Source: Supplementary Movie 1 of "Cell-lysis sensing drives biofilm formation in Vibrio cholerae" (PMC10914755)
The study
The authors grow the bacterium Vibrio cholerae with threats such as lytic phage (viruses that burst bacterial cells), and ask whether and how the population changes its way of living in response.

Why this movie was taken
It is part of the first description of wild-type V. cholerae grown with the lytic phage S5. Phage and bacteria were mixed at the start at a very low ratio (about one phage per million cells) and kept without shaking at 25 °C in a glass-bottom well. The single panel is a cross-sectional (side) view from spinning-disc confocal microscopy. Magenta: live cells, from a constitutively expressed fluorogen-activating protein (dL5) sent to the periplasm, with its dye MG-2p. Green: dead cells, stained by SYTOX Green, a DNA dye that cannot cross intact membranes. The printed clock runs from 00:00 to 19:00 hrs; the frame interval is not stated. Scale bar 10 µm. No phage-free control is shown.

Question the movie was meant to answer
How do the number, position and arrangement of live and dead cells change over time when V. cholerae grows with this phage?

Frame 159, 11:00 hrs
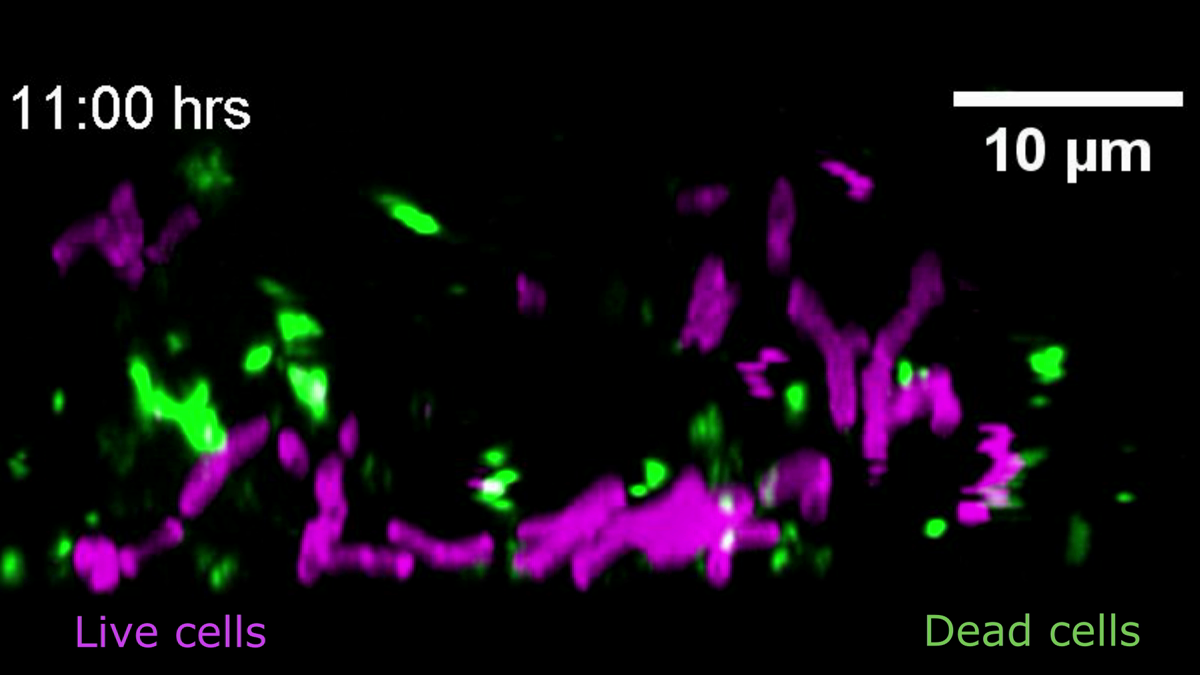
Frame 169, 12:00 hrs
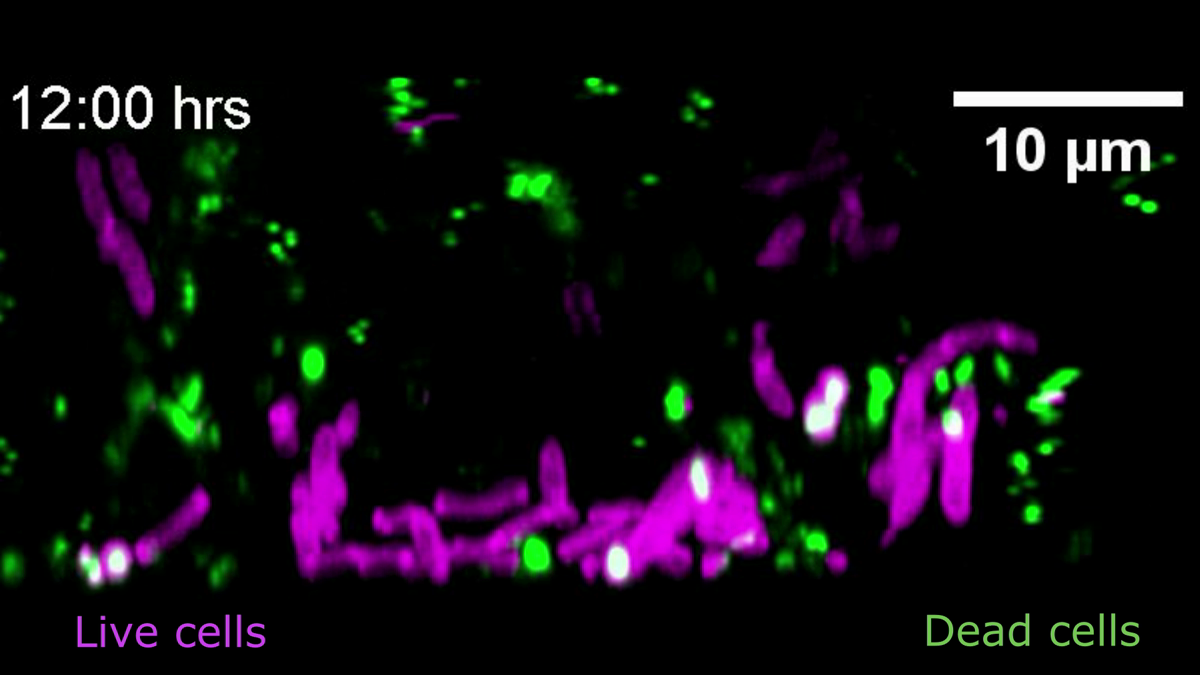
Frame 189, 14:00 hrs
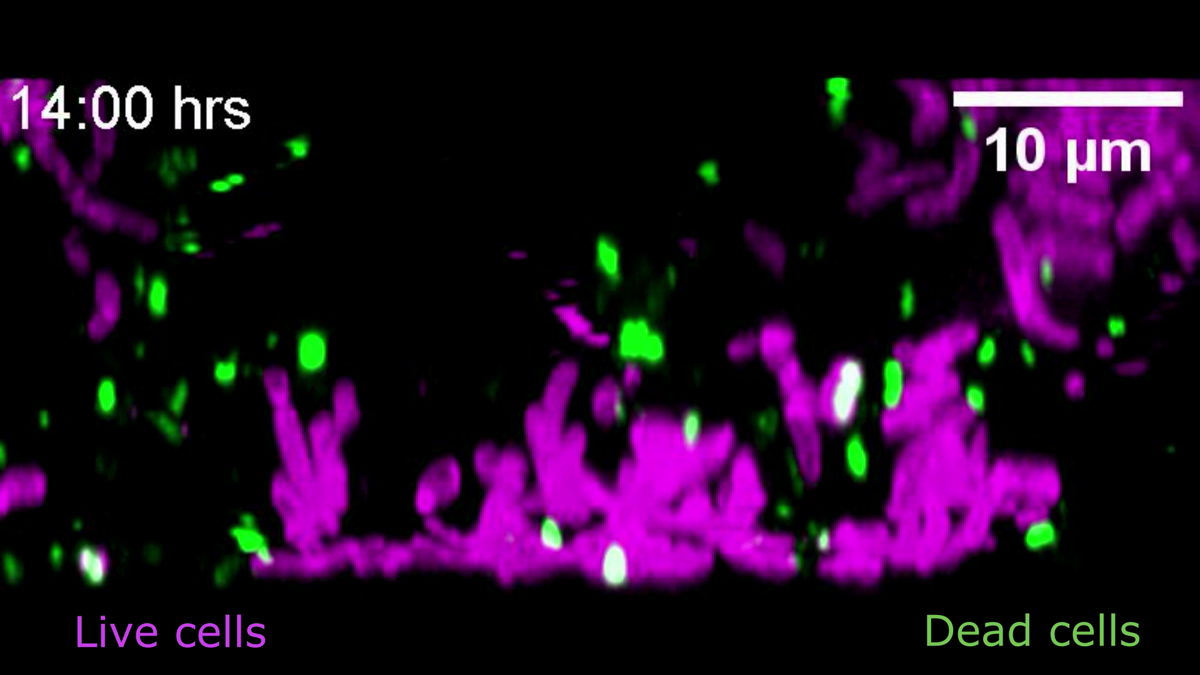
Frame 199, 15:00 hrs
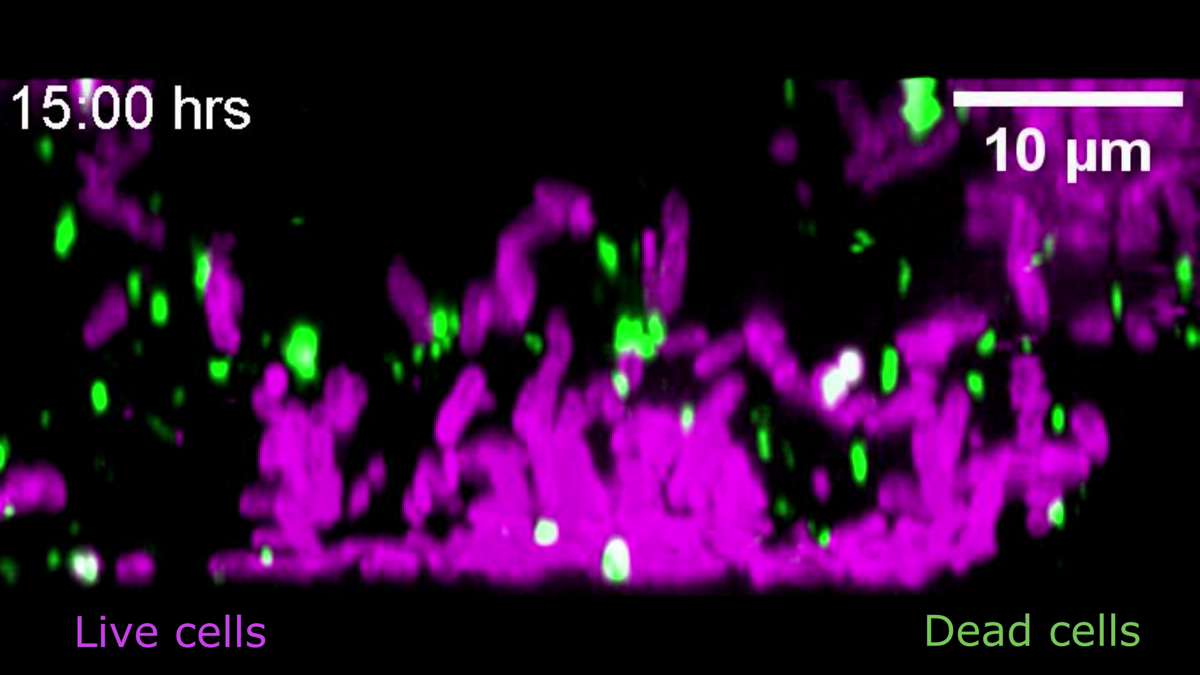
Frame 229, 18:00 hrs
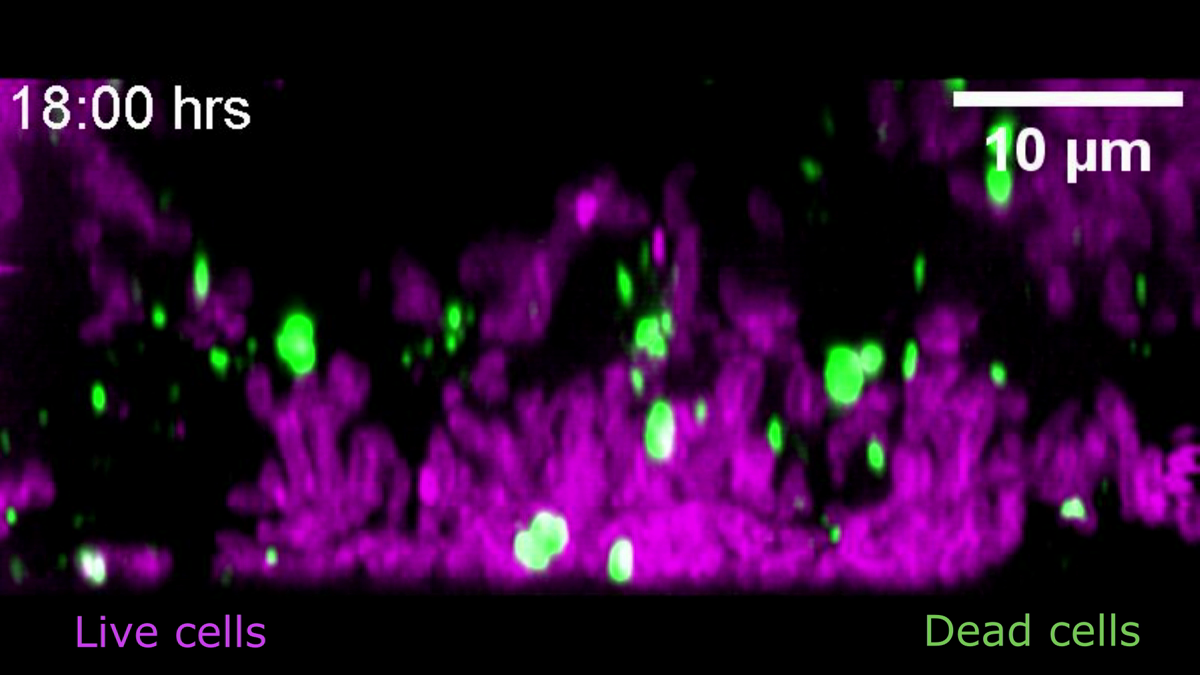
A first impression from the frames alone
Most of the long-lasting double-labelled corpses date from one hour, 11:00 to 12:00, as a second pulse of non-bursting death. Frames: between 11:00 and 12:00 at least four separate sites become strongly labelled by both dL5 and SYTOX: the isolated basal cluster, a basal cell under the mass, a cell near the top of the mass, and the suspended pair. Most can be followed at nearly the same place for hours, several to 19:00. Few comparable bodies then appear until about 17:00. Live area also stalls in this hour. Knowledge: lytic release normally disperses the cell, as most cells seem to be at 04:00. Inference: this may be a second, fairly synchronous phage round in which infected cells lose inner-membrane integrity without dispersing, for example through abortive infection, failed lysis or envelopes held by matrix. It would mean the mode of death changed once cells became grouped. One slice and hourly sampling could exaggerate the synchrony.

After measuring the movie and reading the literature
A small cluster of intact deaths in biofilm
In one phage-exposed cholera biofilm, six bodies at five sites were first seen stained as both live and dead in the same hourly picture, where living cells had stood an hour before, but only two or three of them account for the dead bodies still double-stained hours later, and what killed them was not tested.

Phage cause, minute-scale synchrony and repetition cannot be tested here: there is no phage label, the movie has one frame per hour, and no other movie has a dead-cell channel. One test came out against the title: on strict tracking only 2 of 5 double-labelled bodies at 17:00, and 2 of 5 at 19:00, were first double-labelled at 12:00 (3 of 5 if green-only staining counts). 'Most' is therefore not supported.

What remains is smaller but real in the pixels. Phage S5 kills most of the population early, and survivors build a mass on the glass. Between the 11:00 and 12:00 images six bodies at five sites acquire both the live-cell label and the dead-cell dye. The count is six in all six threshold sets; strict sets give at most two in any other hour, loose sets up to five. Double-labelled area rises five-fold. Saturated green-only neighbours and constant magenta brightness exclude bleed-through and a gain jump. All six sites were live an hour before, modestly above the fair expectation of 56% (P = 0.031). Among all new dead-stained bodies, 9 of 14 lie on earlier live cells, against 1 of 22 in the three hours before and 2 of 23 in the three after. Live area pauses in that hour, but only 48% of live pixels persist, so rearrangement or a plane change contributes.

The biological reading is weaker. Green bodies begin to stay put at just this time (1/14 at 11:00, 8/20 at 12:00, 15/20 at 15:00), so a setting biofilm explains much of the persistence. A changed mode of death is not supported: bodies with both labels appear at 05:00 and 08:00-10:00, and the paper's phage-free view shows a double-labelled rod at 15 h. The averaged bulk signal slows from about 12 h without dropping, against a population-wide second collapse.

The paper prints these bodies in Fig. 1C without describing them, and its panel times run one to two hours ahead of the movie clock. Gradual lysis leaving stained intact bodies is known in attached E. coli infected by T4.

Judgement: a small in-place cluster of deaths in one field (about 55%), with retention by the setting structure a strong rival or contributor. A second phage round is possible (about 20%); a grouping-dependent switch in death is unlikely (about 10%). Dense full-volume imaging with a phage reporter would decide.

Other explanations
1) Capture: bodies become long-lived because the structure sets, not because more die (about 35% as main cause; it certainly contributes). Green-only bodies persist to the next hour at 4/23, 2/19, 4/24, 5/23, 2/20, 5/14, 4/14, 1/14 for 04-11 h, then 8/20, 11/18, 11/19, 15/20, 11/14 for 12-16 h; live overlap rises from about 0.5 to 0.76-0.89 after 12:00. Against as whole story: first appearances peak at 12:00, on sites that were live.
2) Stage, focus or section change, 11:00 to 12:00 (about 15%). For: live overlap 0.48, the lowest after 08:00, and the stall. Against: best alignment needs 3 px, basal cells persist; but a shift out of the plane cannot be excluded from one side view.
3) Ordinary non-phage death (about 15%). For: the phage-free side view at 15 h shows one clearly double-labelled rod and one small green body. Against: only these in a crowded field.
4) Small-number clustering in one field (about 15%).
5) Bleed-through or display artefact (<5%), see controls.
These overlap and do not sum to one.

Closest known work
Nearest opened: PMC7969764 (passages): surface-attached, biofilm-forming E. coli infected with T4 lyse gradually over minutes to hours, leaving propidium-stained intact bodies, unlike explosive planktonic lysis. Same: attached cells become dye-permeable without bursting. Differs: species, phage, deliberate high-dose infection, no regrowth. What is left as new: only that six such bodies appear in one hourly step in a V. cholerae biofilm regrowing after phage; phage cause not shown.
PMC7182436 (passages opened): phage ICP1 delays lysis of V. cholerae on superinfection. Differs: other phage, liquid culture, optical density.
PMC13082703 (passages opened): single-cell imaging of lytic infection in E. coli biofilms; below 5% of cells where curli matrix is made. Differs: lambda, flow, no dead-cell stain in the passages read.
PMC10653837 (not opened; search abstract opening): V. cholerae CBASS abortive infection, candidate mechanism only.
PMC8346279 (not opened; search abstract): phage trapped in E. coli matrix can still kill arriving cells.
No paper found in six searches describes a late death pulse in V. cholerae recovering from phage.

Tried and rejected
Bleed-through of green into magenta (saturated green-only neighbours). Display gain jump at 12:00 (magenta median unchanged). Threshold dependence (six at 12:00 in 6 of 6 sets, though the contrast with other hours shrinks in loose sets). Pure drift-in of dead bodies (9 of 14 new bodies on earlier live cells). Drift of the field in the plane (best shift 3 px). My first statement that 5 of 8 late bodies date from 12:00: withdrawn after strict tracking. Repetition in other movies (no dead stain). Movie 3 mutants: contrast peaks near 11:30-12:00 then falls, but this looks like spreading and filling, so not used.

